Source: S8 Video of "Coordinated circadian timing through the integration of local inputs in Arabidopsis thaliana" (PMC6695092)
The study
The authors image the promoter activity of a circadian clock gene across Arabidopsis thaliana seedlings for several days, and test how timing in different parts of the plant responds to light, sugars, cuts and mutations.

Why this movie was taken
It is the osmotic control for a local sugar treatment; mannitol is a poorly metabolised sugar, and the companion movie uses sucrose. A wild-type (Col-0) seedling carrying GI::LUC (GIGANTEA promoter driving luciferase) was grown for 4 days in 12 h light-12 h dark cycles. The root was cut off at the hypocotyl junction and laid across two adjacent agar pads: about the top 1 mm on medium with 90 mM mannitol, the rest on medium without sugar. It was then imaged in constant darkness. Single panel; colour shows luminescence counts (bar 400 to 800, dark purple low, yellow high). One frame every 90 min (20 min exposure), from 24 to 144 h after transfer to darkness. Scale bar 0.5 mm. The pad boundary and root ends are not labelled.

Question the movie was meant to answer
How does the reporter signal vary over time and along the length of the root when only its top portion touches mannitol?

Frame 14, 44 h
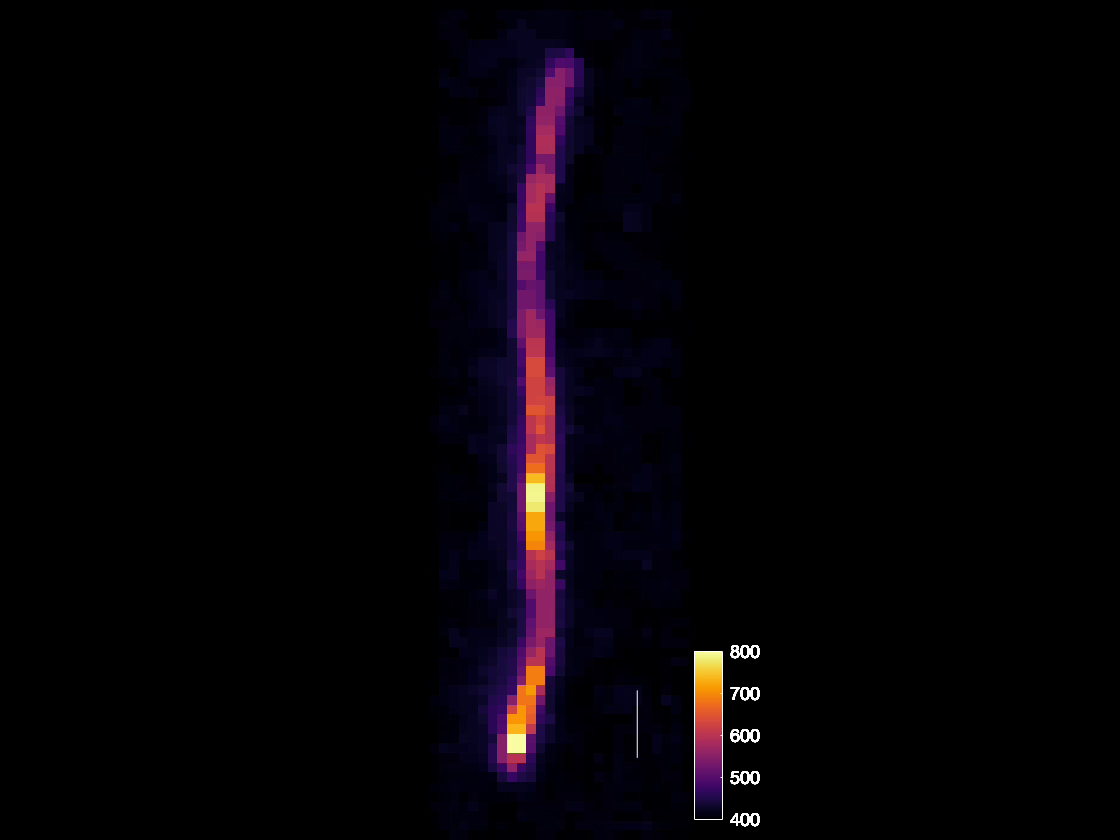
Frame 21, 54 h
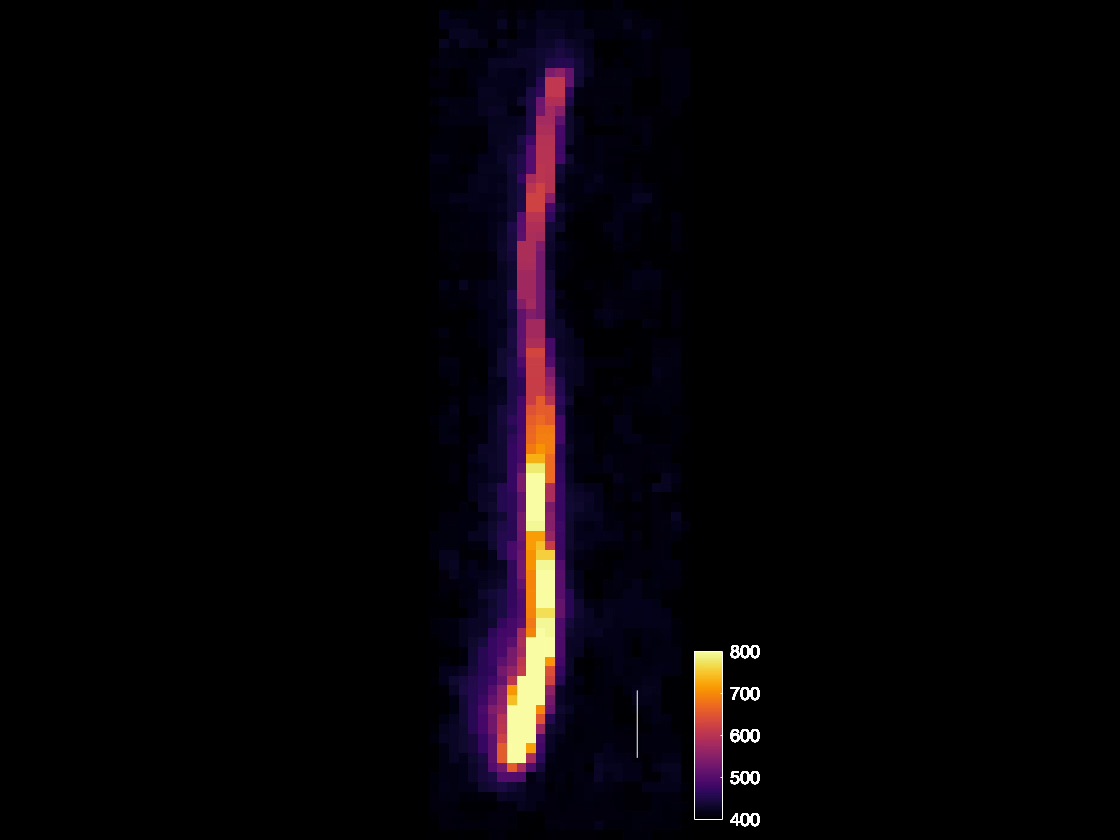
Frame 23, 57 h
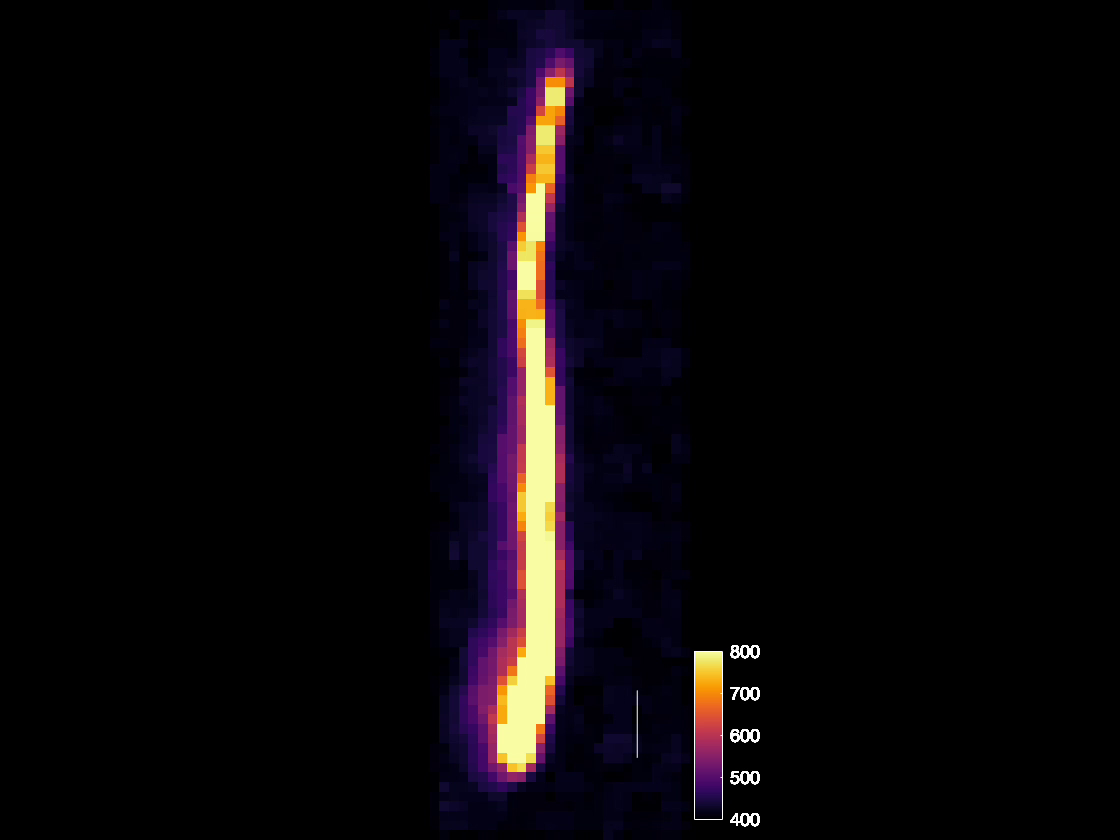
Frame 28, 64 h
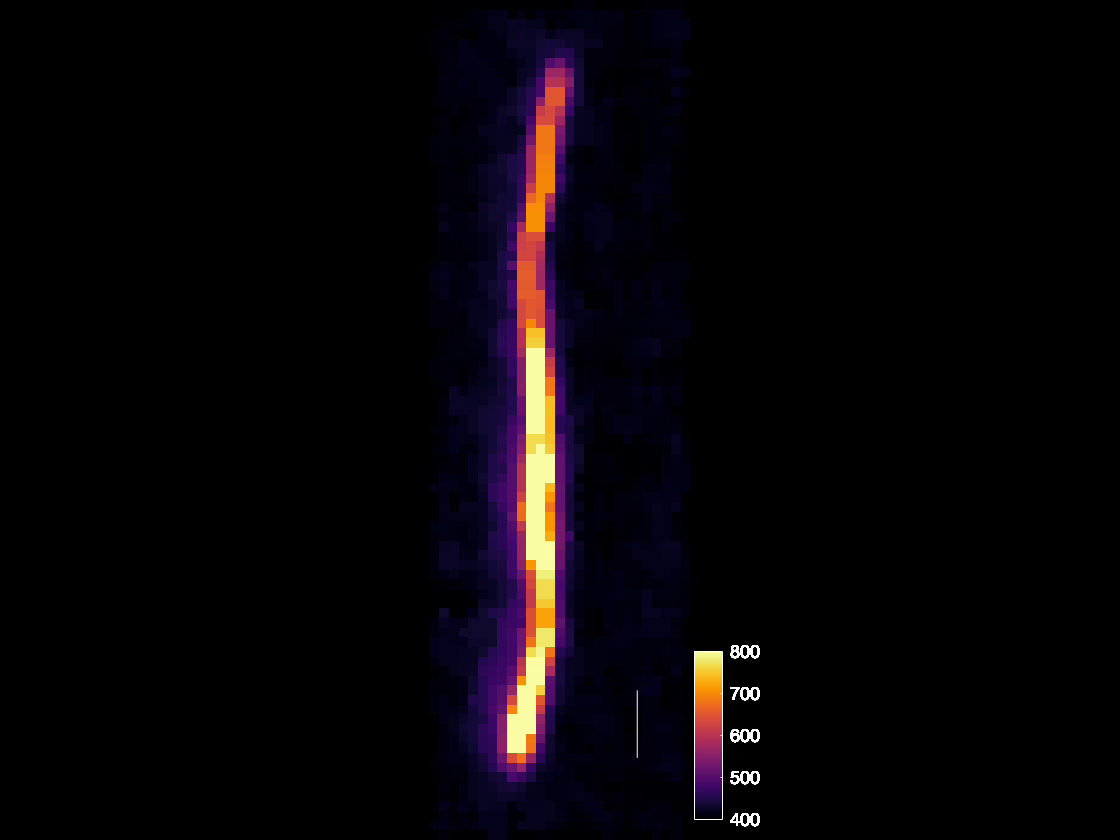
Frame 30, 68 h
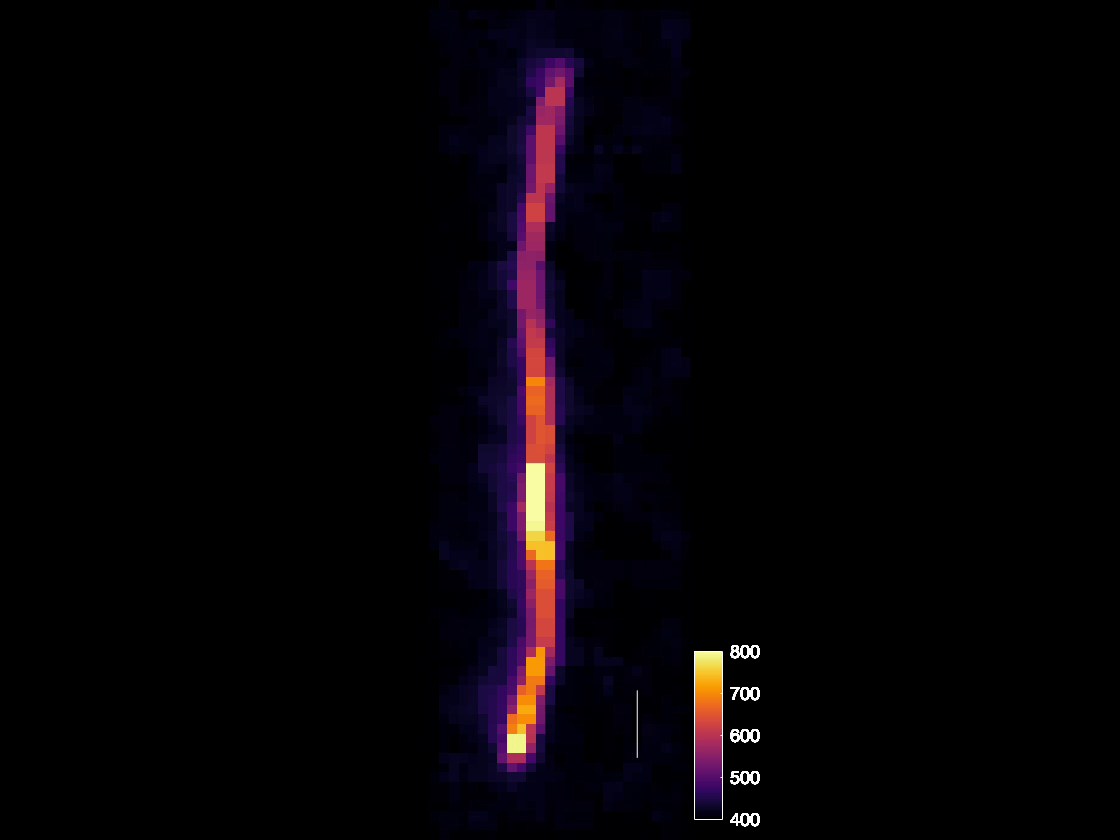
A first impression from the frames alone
One middle-root patch is the last to dim in every fall and narrows to a focus. In the frames, a patch at a constant position holds about 690-800 counts while its neighbours fade, at 44, 68-72, 92-96, 120 and 144 h. It shrinks from roughly 0.6 mm long at 40-44 h to about 0.25 mm at 96-144 h. The shootward edge stays in place and the rootward edge retracts. From 70 h its crests and troughs also come slightly late, so high expression alone does not explain it. Inference: a small group of cells with its own phase and expression level, possibly a lateral root primordium or prebranch site becoming more compact. Clock rephasing in lateral roots is known from other work. An alternative is that only the brightest cells stay visible as overall output falls.

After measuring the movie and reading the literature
A bright mid-root patch runs slightly late
In this one cut root, a stretch of about half a millimetre in the middle is about 1.4 to 1.8 times brighter than its neighbours and its daily rhythm runs about one to two hours late, so it is the last part outside the tip to dim each day; what makes those cells different was not tested.

What the cells are cannot be tested here: there is no transmitted light and no auxin marker, and there is only one root.

The first reader saw a mid-root patch that stays lit while the rest of the root fades. It is there in 5 of 5 falls. A segment about 3.0 mm from the cut end gives about 1.5 to 2.5 times the light of its shootward neighbours. The excess survives summing across the root, so it is not simply pixel sampling, although that and the authors' median filter sharpen its edges. The tip can be as bright, so the patch is last to dim only outside the tip.

Is it merely brighter, or also late? Both. A brighter patch would keep one ratio to its neighbours in fall and rise. Instead the ratio is 2.15 at 96 h but 1.19 at 106.5 h. Fitting gain and lag together, the patch trails the shootward side by 0.25, 0.75, 1.5 and 2.75 h in successive troughs (3 of 4 beyond error) and the rootward side by about 2 h in 4 of 4. Row sums and unsmoothed data agree; the fourth shootward value is uncertain when an offset is allowed. Against this, unsaturated side light shows no delay from the shootward side in the first two cycles, and clipping explains part of the peak-time delay.

The narrowing is weaker. Width goes from about 0.55 mm up to 0.75 and down to about 0.4 mm, and also shrinks within single falls. What changes is the rootward half: it starts late and loses that delay while the patch becomes later. The simplest reading is that the early phase of the tip side spreads shootward, like the tip wave the authors describe; that link is inference. It does not explain the brightness or the sharp shootward edge.

The paper's phase plot of a mannitol root, very probably this one, shows the crest bulging late at about 2.6-3.1 mm, without comment. Text and S18 Fig compare only top and middle. Of five other movies, one, the sucrose root, has a similar bright patch; its lateness is mixed. Four show none, at less sensitive display ranges.

A lateral root site remains possible: clock rephasing is known at induced sites, but nothing here identifies one. I judge this a local difference in output and timing within a known wave pattern. Unclipped data for more roots, with an auxin reporter, would decide.

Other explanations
1. Brightness only, survivors above a fixed colour threshold (first reader's alternative), about 15%. For: gain 1.4-1.8; some clipping bias; no side-light delay from the shootward flank in cycles 1-2. Against: constant gain leaves 30-65 counts rms vs 12-15 with lag in the last three troughs, and a free offset does not help (29-65 vs 7-15).
2. Lateral root primordium or prebranch site, about 15%. Deciding tests (DR5, clearing, transmitted light) cannot be run here. For: fixed, local; clock rephasing is published at induced lateral root sites. Against: no outgrowth visible by 144 h; 0.4-0.7 mm is wide for a primordium (established knowledge), though light scatters; a small gradual lag is not an evident reset.
3. Optical or sampling effect as the whole cause, about 5%. For: root occupies one pixel column there and two elsewhere; filtered plateaus. Against: excess and lag survive row sums, and fixed optical gain cannot make a lag.
4. Mannitol border effect, unlikely: border about 1 mm, patch about 3 mm from the cut; a bright patch also occurs with sucrose. The border itself is not visible. Remaining 5%: other causes such as local damage.

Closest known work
Nearest: PMC6695092 (source, opened), which plots the late bulge in Fig 7H without comment. Left as new: the local excess brightness, the growing lag behind the shootward side and the loss of delay in the rootward half, in one root. PMC5988422 (Gould 2018, passages opened): waves down and up the root, desynchronised cells, period differences and coupling; the passages read describe no fixed bright late patch. PMC4506504 (Voss 2015, passages opened): clock rephases at gravity-induced lateral root sites and TOC1:LUC oscillation appears in the bend; there the site is induced and identified, in constant light; here no marker and a small lag. PMC9291669 (passages opened): GI promotes lateral root number through TIR1; no GI promoter map at primordia in the passages read. PMC8559795 (abstract only): GI::LUC imaging in prr7 mutants.

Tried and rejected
Frame differences all nonzero: no repeated frames. Row maximum alone: depends on pixel-column sampling, so row sums and side light were added. Raw ridge peaks: clipped at 800, so censored fits, level crossings and gain-plus-lag fits were used. S7 row-sum panel: background subtraction too harsh. S7 lag fits: unstable between neighbouring positions, so lateness there is not claimed. Fifth-cycle phases not used: dim and incomplete. Search for earlier root phase-resetting work found no relevant paper.

